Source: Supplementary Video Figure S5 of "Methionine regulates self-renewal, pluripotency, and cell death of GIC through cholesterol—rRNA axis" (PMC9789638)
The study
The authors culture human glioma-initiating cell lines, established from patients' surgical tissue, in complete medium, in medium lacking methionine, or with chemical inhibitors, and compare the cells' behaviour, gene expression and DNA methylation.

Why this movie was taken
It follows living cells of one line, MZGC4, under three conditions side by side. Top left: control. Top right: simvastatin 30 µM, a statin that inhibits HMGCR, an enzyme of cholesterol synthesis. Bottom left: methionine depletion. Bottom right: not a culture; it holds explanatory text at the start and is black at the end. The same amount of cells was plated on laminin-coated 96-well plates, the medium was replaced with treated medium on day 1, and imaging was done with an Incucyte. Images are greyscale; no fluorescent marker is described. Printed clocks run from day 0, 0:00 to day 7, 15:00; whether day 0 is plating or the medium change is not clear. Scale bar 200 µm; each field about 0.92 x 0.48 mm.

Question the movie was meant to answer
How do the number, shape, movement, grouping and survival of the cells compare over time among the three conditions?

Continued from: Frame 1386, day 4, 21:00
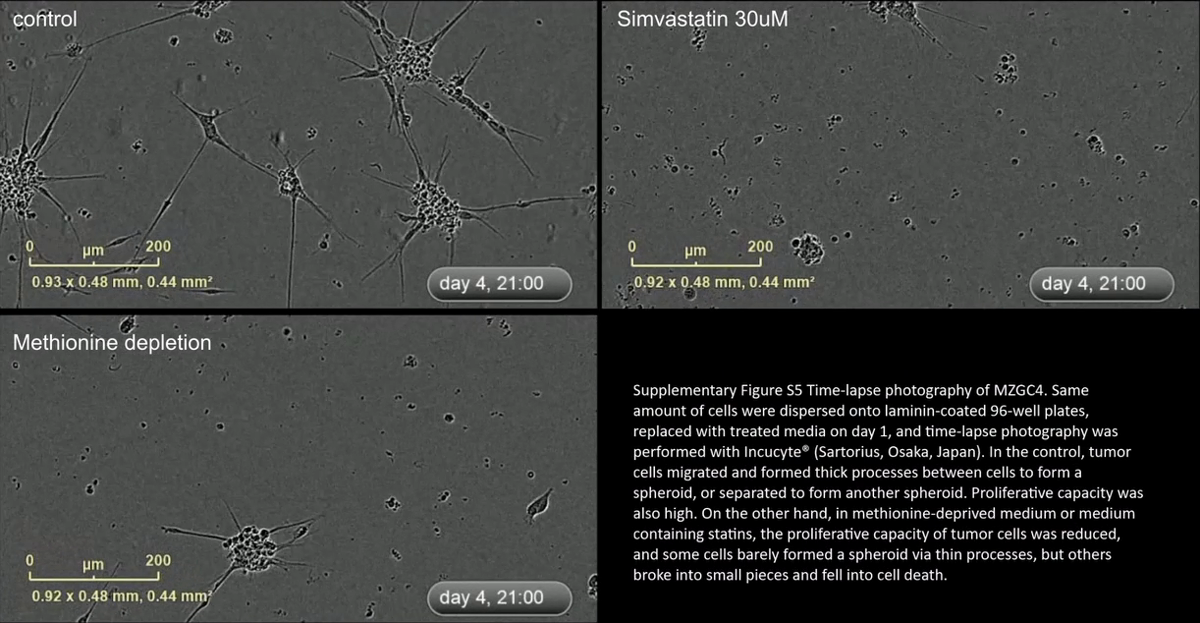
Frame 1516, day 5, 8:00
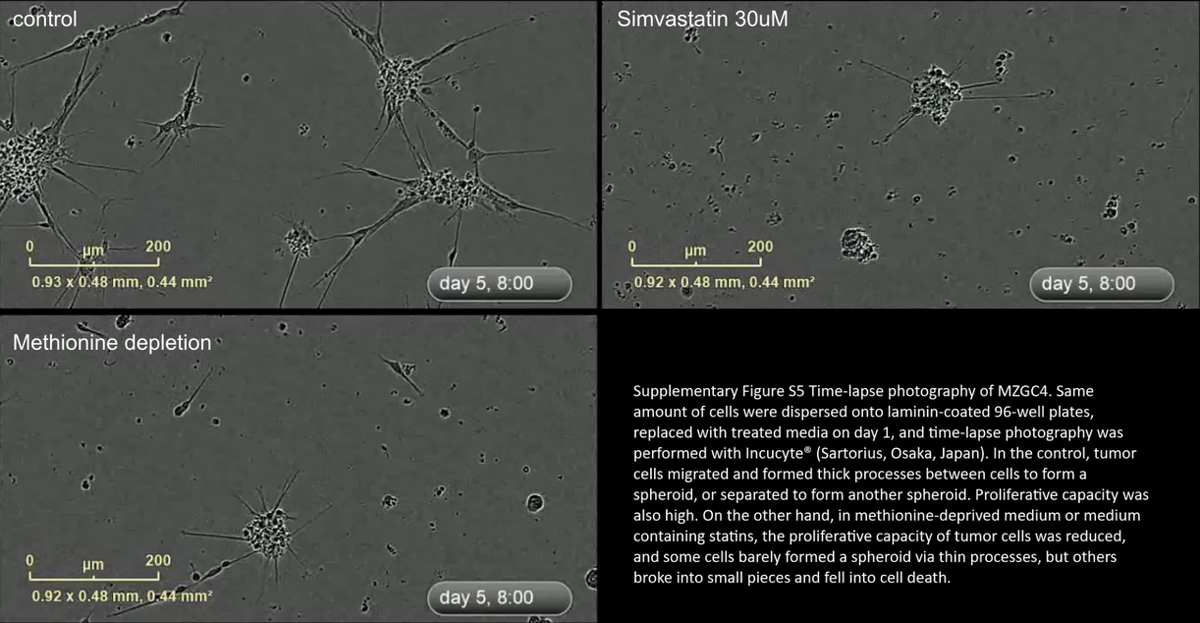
Control cells pass between clusters through temporary contacts. The small middle cluster pulls up to the branching spindle group by 23:00, parts from it by about day 5, 4:30, and instead meets an arm of the large lower cluster. By 5:30 a spindle cell has come free between them, and by 8:00 it seems incorporated into that arm. Meanwhile the upper cluster's cell-lined strand swings down and joins the lower cluster by 5:30. Doubly linked, the lower cluster stretches into a band, probably under tension from both sides.

The simvastatin-treated group re-enters by 2:00, then bears long, thin arms at 8:00. Its neighbour shifts about 70 µm in two steps, one soon after 4:00 and one after 7:00, almost without arms. That movement could be weakly attached rolling rather than crawling.

The methionine-depleted cluster keeps re-aiming its arms without enlarging. A spindle cell enters and reaches a stationary clump by 8:00, so motility persists outside the cluster. Another nearby spindle cell apparently rounds up, from mitosis, detachment or early death.

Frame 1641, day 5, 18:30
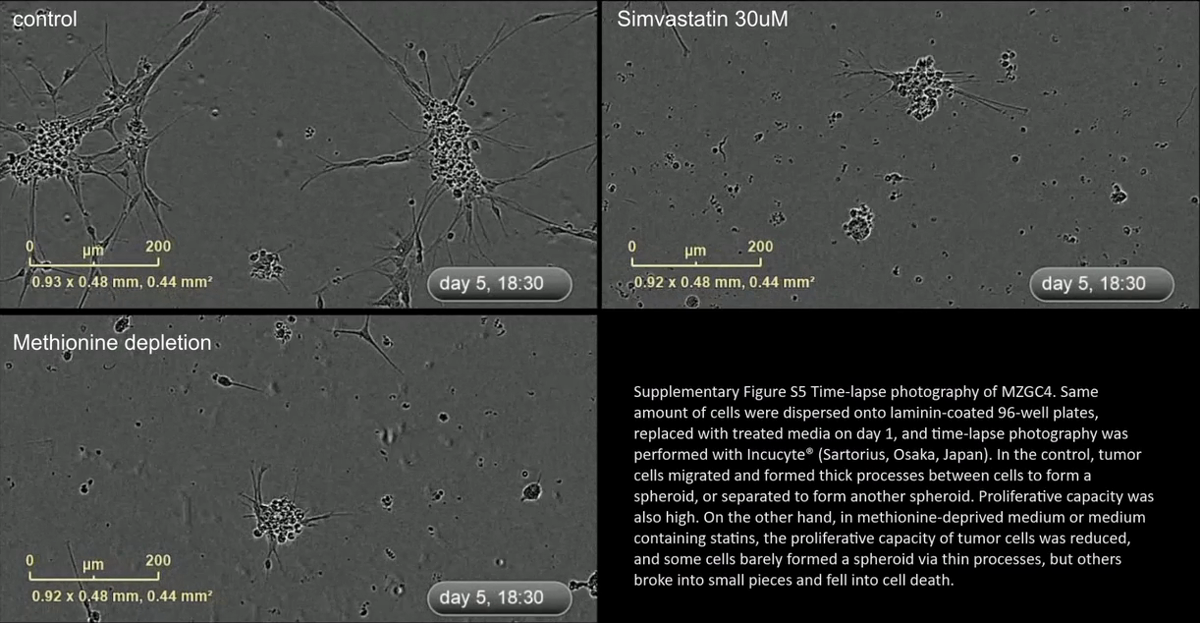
Control cells turn the double bridge between their two large clusters into full fusion. The gap closes by 13:30, the bodies meet at a narrow neck by 15:00, and a single column stands by 17:00, with strand cells apparently drawn in, probably by shared actomyosin tension. Cells also disperse: the lower cluster's cell-lined arm leaves the small middle cluster by 11:00, then spreads below as a spindle network. On the left, the branching group becomes linked to the neighbouring large cluster. The middle cluster loses nearly all its arms, so an armless state is not specific to simvastatin, as I had implied.

The methionine-depleted main cluster draws its cell-lined trailing arm back in: between 13:30 and 16:00 the cells on it come up against the body and the arm disappears, leaving shorter arms. Traction and adhesion still work, yet the cluster does not enlarge. Nearby, a spindle cell rounds, then re-extends a process without visible division, so rounding alone does not mean death. Another seems to tow a clump upward.

The upper simvastatin-treated cluster keeps thin arms but becomes looser and lobed, possibly from weakened adhesion. The lower one remains armless, although a few small cells between the two still spread and shift.

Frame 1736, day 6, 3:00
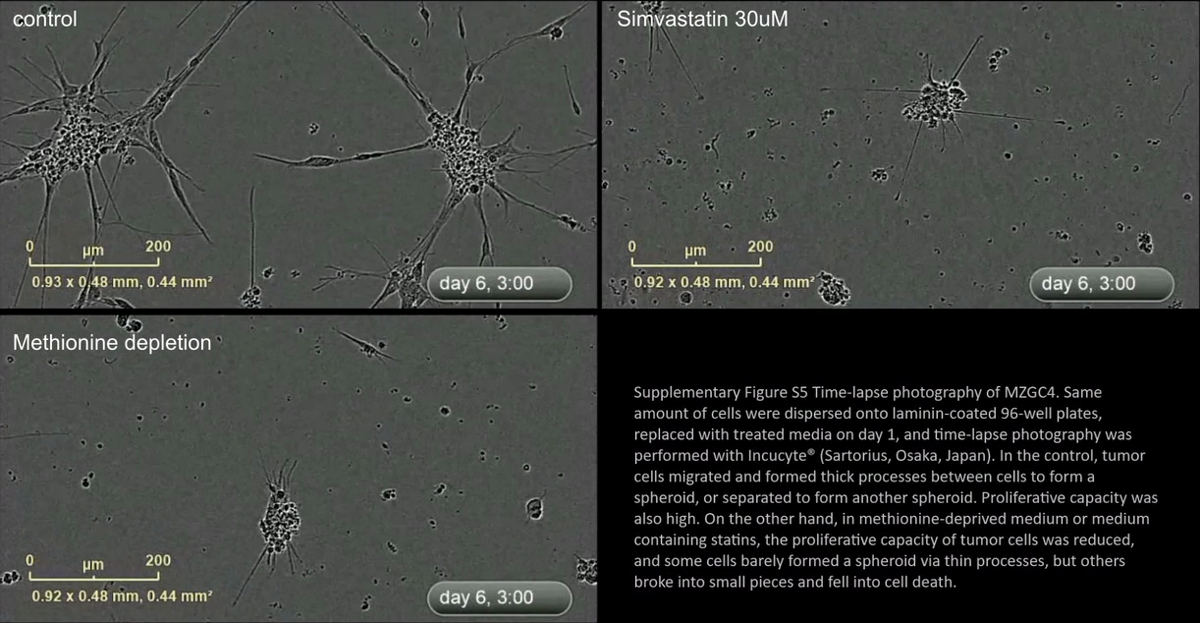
Simvastatin-treated cells can still protrude. The lower cluster sends out a short process by 21:00 and a longer one by 22:30, then loosens into lobes and shifts roughly 100 µm in broadly that direction by day 6, 3:00, again nearly armless. This favours process-led pulling over the weakly attached rolling I had suggested. The upper cluster sheds several short arms but from about 22:00 keeps straight, very thin arms of 100 µm or more on opposite sides through to 3:00. Such lasting reach argues against a general failure of protrusion, whatever the state of Rho prenylation. A small group between the two clusters also extends processes and moves.

Control cells keep consolidating: the branching group is drawn into the left cluster, while the right-hand column contracts on thick, cell-lined arms and links to the spindle network below. The formerly armless middle cluster mostly slips out of view, leaving a process of about 150 µm.

The methionine-depleted cluster elongates between arms at its two ends, probably under tension, without enlarging. A nearby spindle cell is now apparently round. Mass death is not evident.

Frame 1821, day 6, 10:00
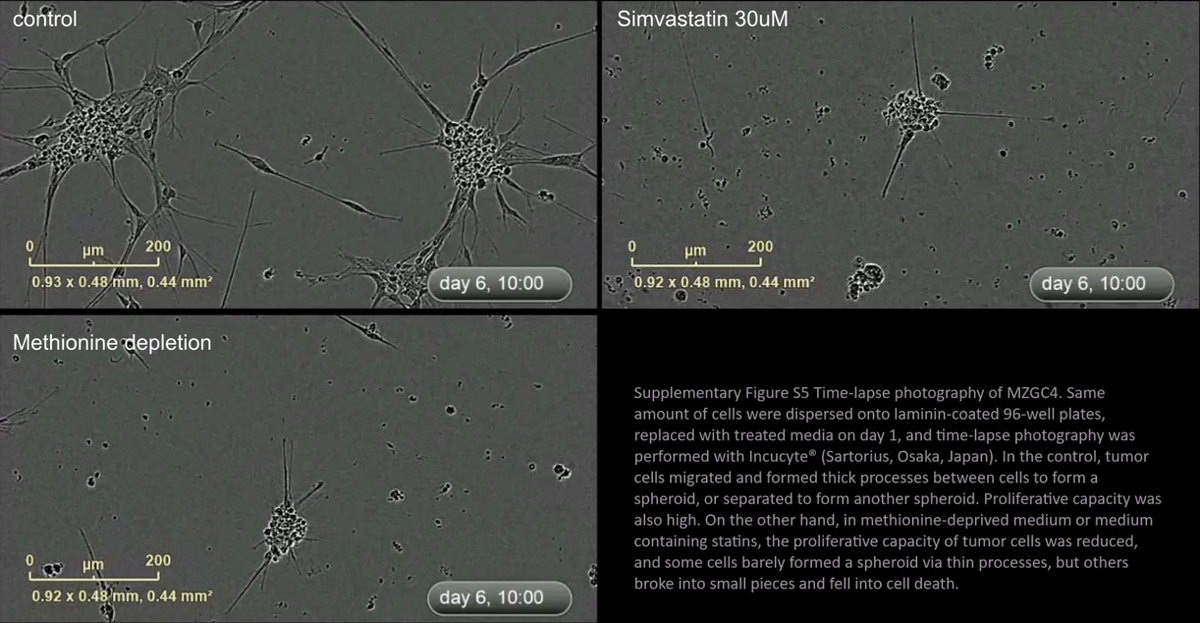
Control cells break up a cell-lined arm and disperse from it, so these arms serve as exit routes as well as anchors. The right-hand column's long arm lets go, and by 10:00 its cells lie free between the two large clusters as a chain with two bodies. Adhesion at its base probably yielded to tension. The left cluster re-aims its arms, and cells at the end of one downward arm spread into a small branching group that stays linked to it.

The upper simvastatin-treated cluster takes in the small motile group that had been crossing below it by about 5:00, then changes from lobed to rounder and shifts about 45 µm toward an arm that shortens and thickens, consistent with traction. A round lobe swells on its far side by 7:00 and by 9:00 sits apart as a small clump, so cohesion may be weakened there. The lower cluster dips out of the field around 5:30, returns by 6:30 and shifts inward, ragged and without visible arms. Weakly attached drift is therefore possible again, despite my preference for process-led pulling.

The methionine-depleted cluster shortens, grows straight upward arms and does not enlarge. A spindle cell enters nearby, so motility persists.

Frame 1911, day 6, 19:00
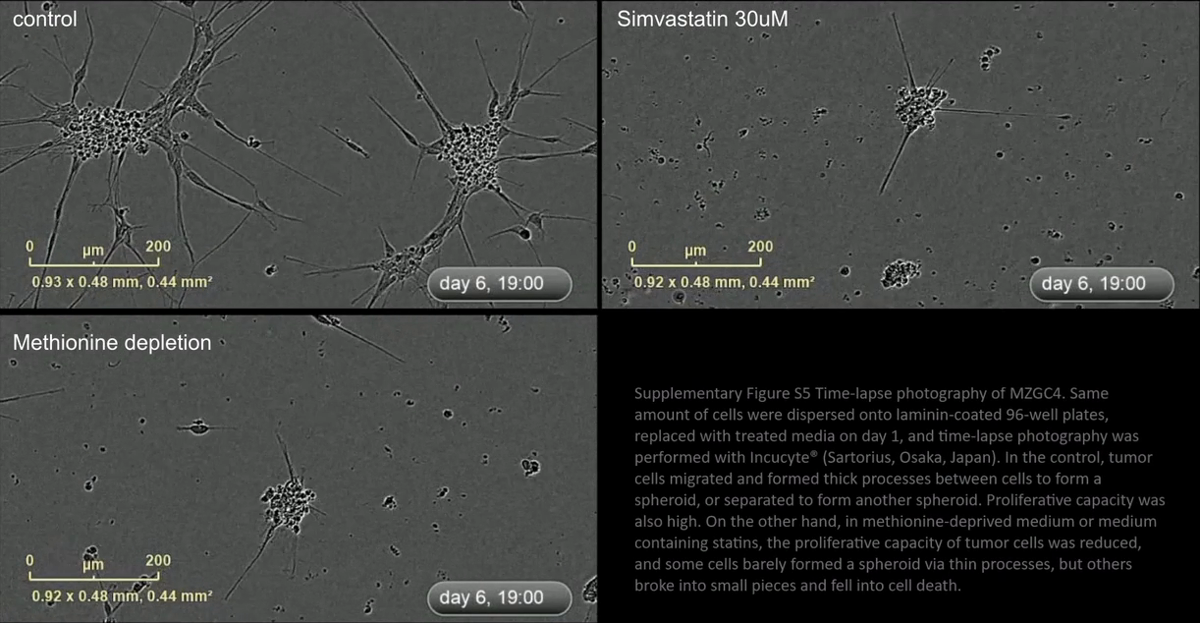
Control cells are spreading out along thick arms while their clusters stay anchored. The left cluster stretches into a band, apparently between opposing arms, and sends more cell-lined processes across the laminin. The freed chain has broken up by 19:00: one spindle cell remains alone in the gap, while others may have joined these arms. The right cluster keeps its cabled partner.

The upper simvastatin-treated cluster takes back the small round clump by about 13:30, so the separation was temporary and cell-cell adhesion still works. Long, thin arms persist as the body shifts slightly outward and back. The lower cluster, however, parts from a small round body and moves roughly 70 µm between 14:30 and 19:00 without visible long arms. Weak grip and poor cohesion, perhaps from lost prenylation or toxicity, fit this.

The methionine-depleted cluster advances about 45 µm toward its upward arms, mainly after 14:30, without enlarging, so traction persists. Above it, a motile cell ends as a two-armed spindle.

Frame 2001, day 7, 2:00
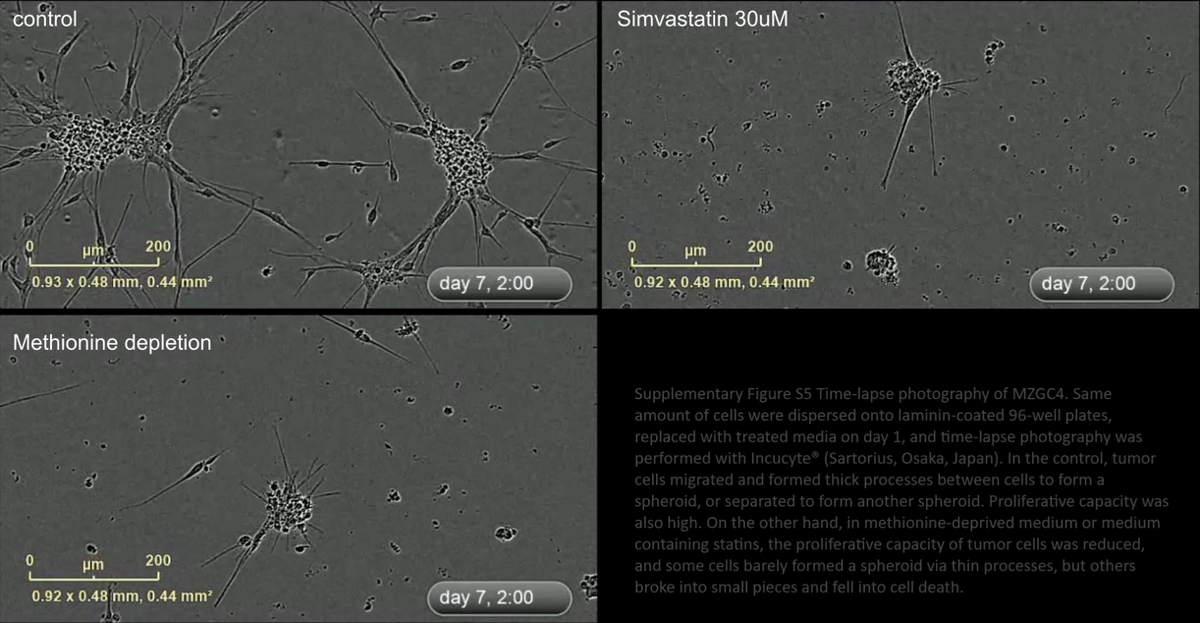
Control cells are leaving their clusters and crawling across the laminin, while the cores stay anchored on many arms. The gap between the clusters, which held one spindle cell, now holds several, including one with a long process that almost meets an arm of the right cluster. These cells probably detached from arm tips, though entry or division could contribute. A cell that sits round above the right cluster for some four hours flattens into a spindle by about 2:00, so rounding passes in the control too.

The upper simvastatin-treated cluster loses its long sideways arm by 20:00, and its body moves about 20 µm away from that side within the hour, as expected if the arm had been under tension. It then keeps upward and downward arms and shifts about 30 µm upward, consistent with traction. The lower cluster puts out a thin process at about 22:30, visible until 23:30, then shifts roughly 70 µm broadly that way by 2:00, its shape changing throughout. My weak-grip reading thus needs tempering: short-lived processes may still pull it, though drift remains possible.

The methionine-depleted cluster bears more short, radiating arms without enlarging. Round bodies sit along its lower arm by 1:00, perhaps leaving or joining, and nearby spindle cells keep crawling, so motility outlasts any visible growth.

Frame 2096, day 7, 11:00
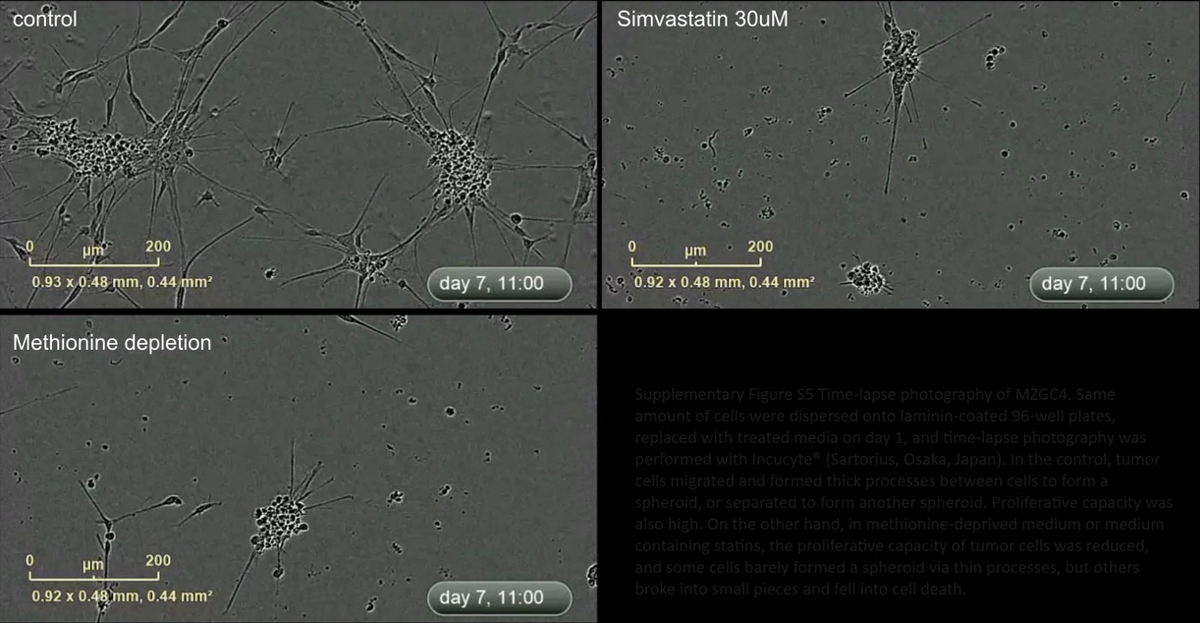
Control cells that had scattered between the clusters are regrouping. By about 4:00 the loose spindle cells have gone from the gap, several apparently taken up by an arm of the right cluster. That arm then reaches out across the gap, and by 7:30 its far cells stand as a star-shaped group tied back by a thin process, which is lost by 11:00. A smaller branched group likewise leaves the cell-lined strand that by 4:00 joins the left cluster to the compact group below. Arms therefore take up loose cells and then release new groups. The lower group, now many-armed, stays tethered to the right cluster.

The lower simvastatin-treated cluster repeatedly changes outline, then by 10:00–11:00 puts out several short processes around its edge. Its protrusive machinery therefore still works, which weakens my drift reading, though reach stays short. The upper cluster elongates and shifts nearly 60 µm upward, trailing a long, thin arm.

In the methionine-depleted well, a process-bearing chain rises into view by about 4:00 and by 6:00 meets the long process of a nearby spindle cell, making a branched link. A second spindle cell touches it at about 9:30 and parts again. The main cluster stretches between its arms without clear enlargement.

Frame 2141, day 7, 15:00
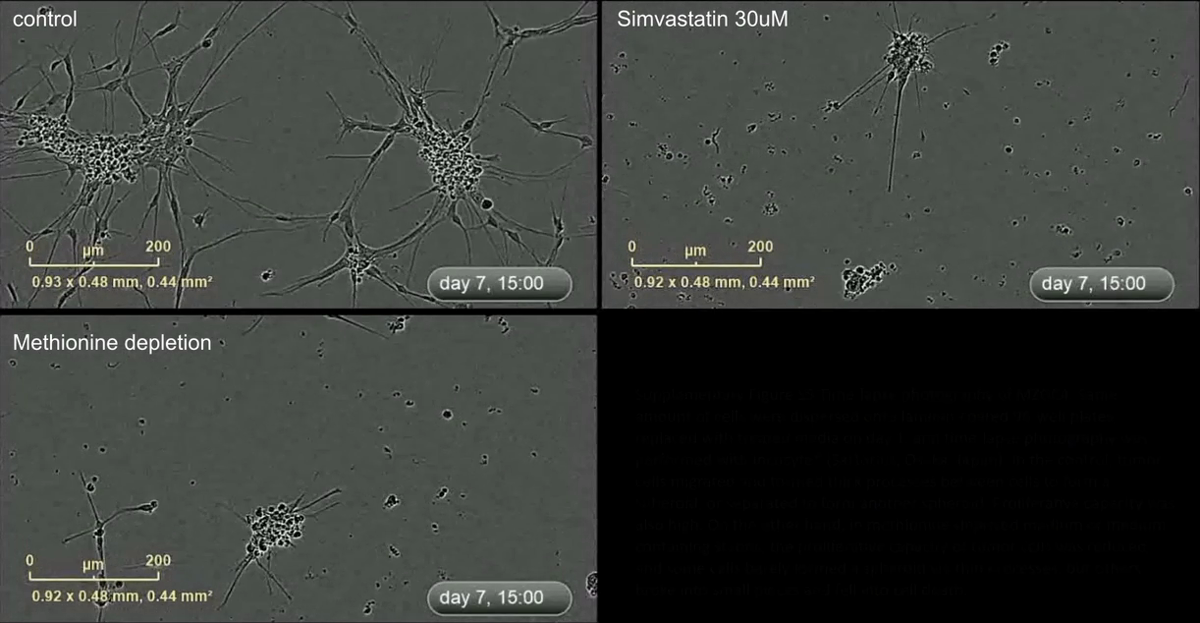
Control cells complete the regrouping by tying their clusters into one network. The star-shaped group regains a long process to the right cluster by about 12:00, crawls down the gap and reaches the compact lower group by 13:30–14:00; by 15:00 spindle cells line a chain along this route. A cell-lined strand joins the same group to the left cluster, so tension and traffic could pass between all three.

The lower simvastatin-treated cluster withdraws its short processes by about 12:30 and ends as a ragged chain of rounded cells, so its protrusion is again brief. The upper one rounds up but keeps its long arm, and a second arm reaches a small clump.

In the methionine-depleted well, the branched chain keeps its linked spindle cell, while the other nearby spindle cell crawls past it and stays free. The cluster re-aims its arms without enlarging.

By the end the area covered by control cells has nearly doubled from its start, from about 12% to 23% of the field, whereas both treated fields finish below their own starts (about 8% to 6% with simvastatin, 7% to 5% without methionine). That fits impaired growth or survival under both treatments, though migration and uneven starts still confound it.

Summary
Glioma-initiating cells balance grip on laminin against adhesion to one another. Their processes act as anchors, crawling routes and probably actomyosin tension lines. In all three wells, scattered cells gathered into clusters within 14:30, too fast for division alone, and groups kept merging through day 2.

Control clusters kept exchanging cells. A bridge formed, broke and re-formed on day 4, and two large clusters fused on day 5 (13:30–17:00). Cells left arms and dispersed on days 6–7, were taken up by other arms and released as new groups, leaving large clusters tied into a network by thick, cell-lined arms at day 7, 15:00.

The methionine-depleted cluster, formed by fusion around day 2, 14:30, kept moving, re-aiming its arms and drawing in cells and round bodies, but showed no net enlargement.

Simvastatin-treated clusters differed from day 3–4 onward. One rebuilt long, thin arms and carried them through most of days 5–7; the other stayed mostly armless, with brief, short processes, and ended as a ragged chain of rounded cells. Reduced Rho-GTPase prenylation is a plausible cause that the movie does not test.

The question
The movie answers partly. Control cells cover about 12% of the field at the start and 23% at day 7, 15:00, whereas coverage falls from about 8% to 6% under simvastatin and from 7% to 5% without methionine. The control thus gains relative to its own denser start, and the gap is already clear by day 4–5. Shape and grouping differ clearly: thick, cell-lined arms in control, a compact cluster with shorter arms without methionine, and thin-armed or nearly armless clusters under simvastatin (day 6, 10:00). Movement persists in all three.

Proliferation and survival remain unresolved. The caption reports reduced proliferation and death in some treated cells. I saw no wave of death, but isolated cell-sized bodies in both treated wells fell by more than half over the first three to four days without a matching gain in the clusters, consistent with slow loss by death, detachment or exit. In the control they also became fewer, but its clusters grew. One small field per condition, migration across field edges and no death or division marker prevent a firmer conclusion.

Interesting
1. Without methionine, cells migrated and pulled through day 7 while their cluster's projected area rose and fell without a lasting gain. Motility may need less methionine than growth does. Moderately sure of the pattern, unsure of the cause; a flat area could hide a change in thickness. Test: track whole wells with nuclear and EdU labels, then restore methionine or supply S-adenosylmethionine.

2. Two simvastatin-treated clusters in one field differed: one kept long, thin arms, the other was mostly armless. When the armed cluster lost a long arm (day 6, about 20:00), its body moved some 20 µm the other way, so such arms can bear tension. In U251 glioblastoma cells simvastatin moves RhoA, Rac and Cdc42 off membranes, and simvastatin-induced tumour-cell death depends on lost isoprenoids, not cholesterol [PMC5366866]; whether that holds here is unknown. Residual prenylation, cell state or cluster history could differ. Sure of the contrast, but it rests on two clusters. Test: many clusters with Rac and RhoA activity reporters, and rescue with geranylgeraniol versus cholesterol.

3. Control bridges repeatedly formed, filled with cells and broke, sometimes before clusters fused and sometimes before cells scattered. The balance of grip, tension and cohesion may set which occurs. Sure of the remodelling, less of the tension. Test: laser-cut bridges, measure traction, and vary laminin density, myosin activity or cadherin function.

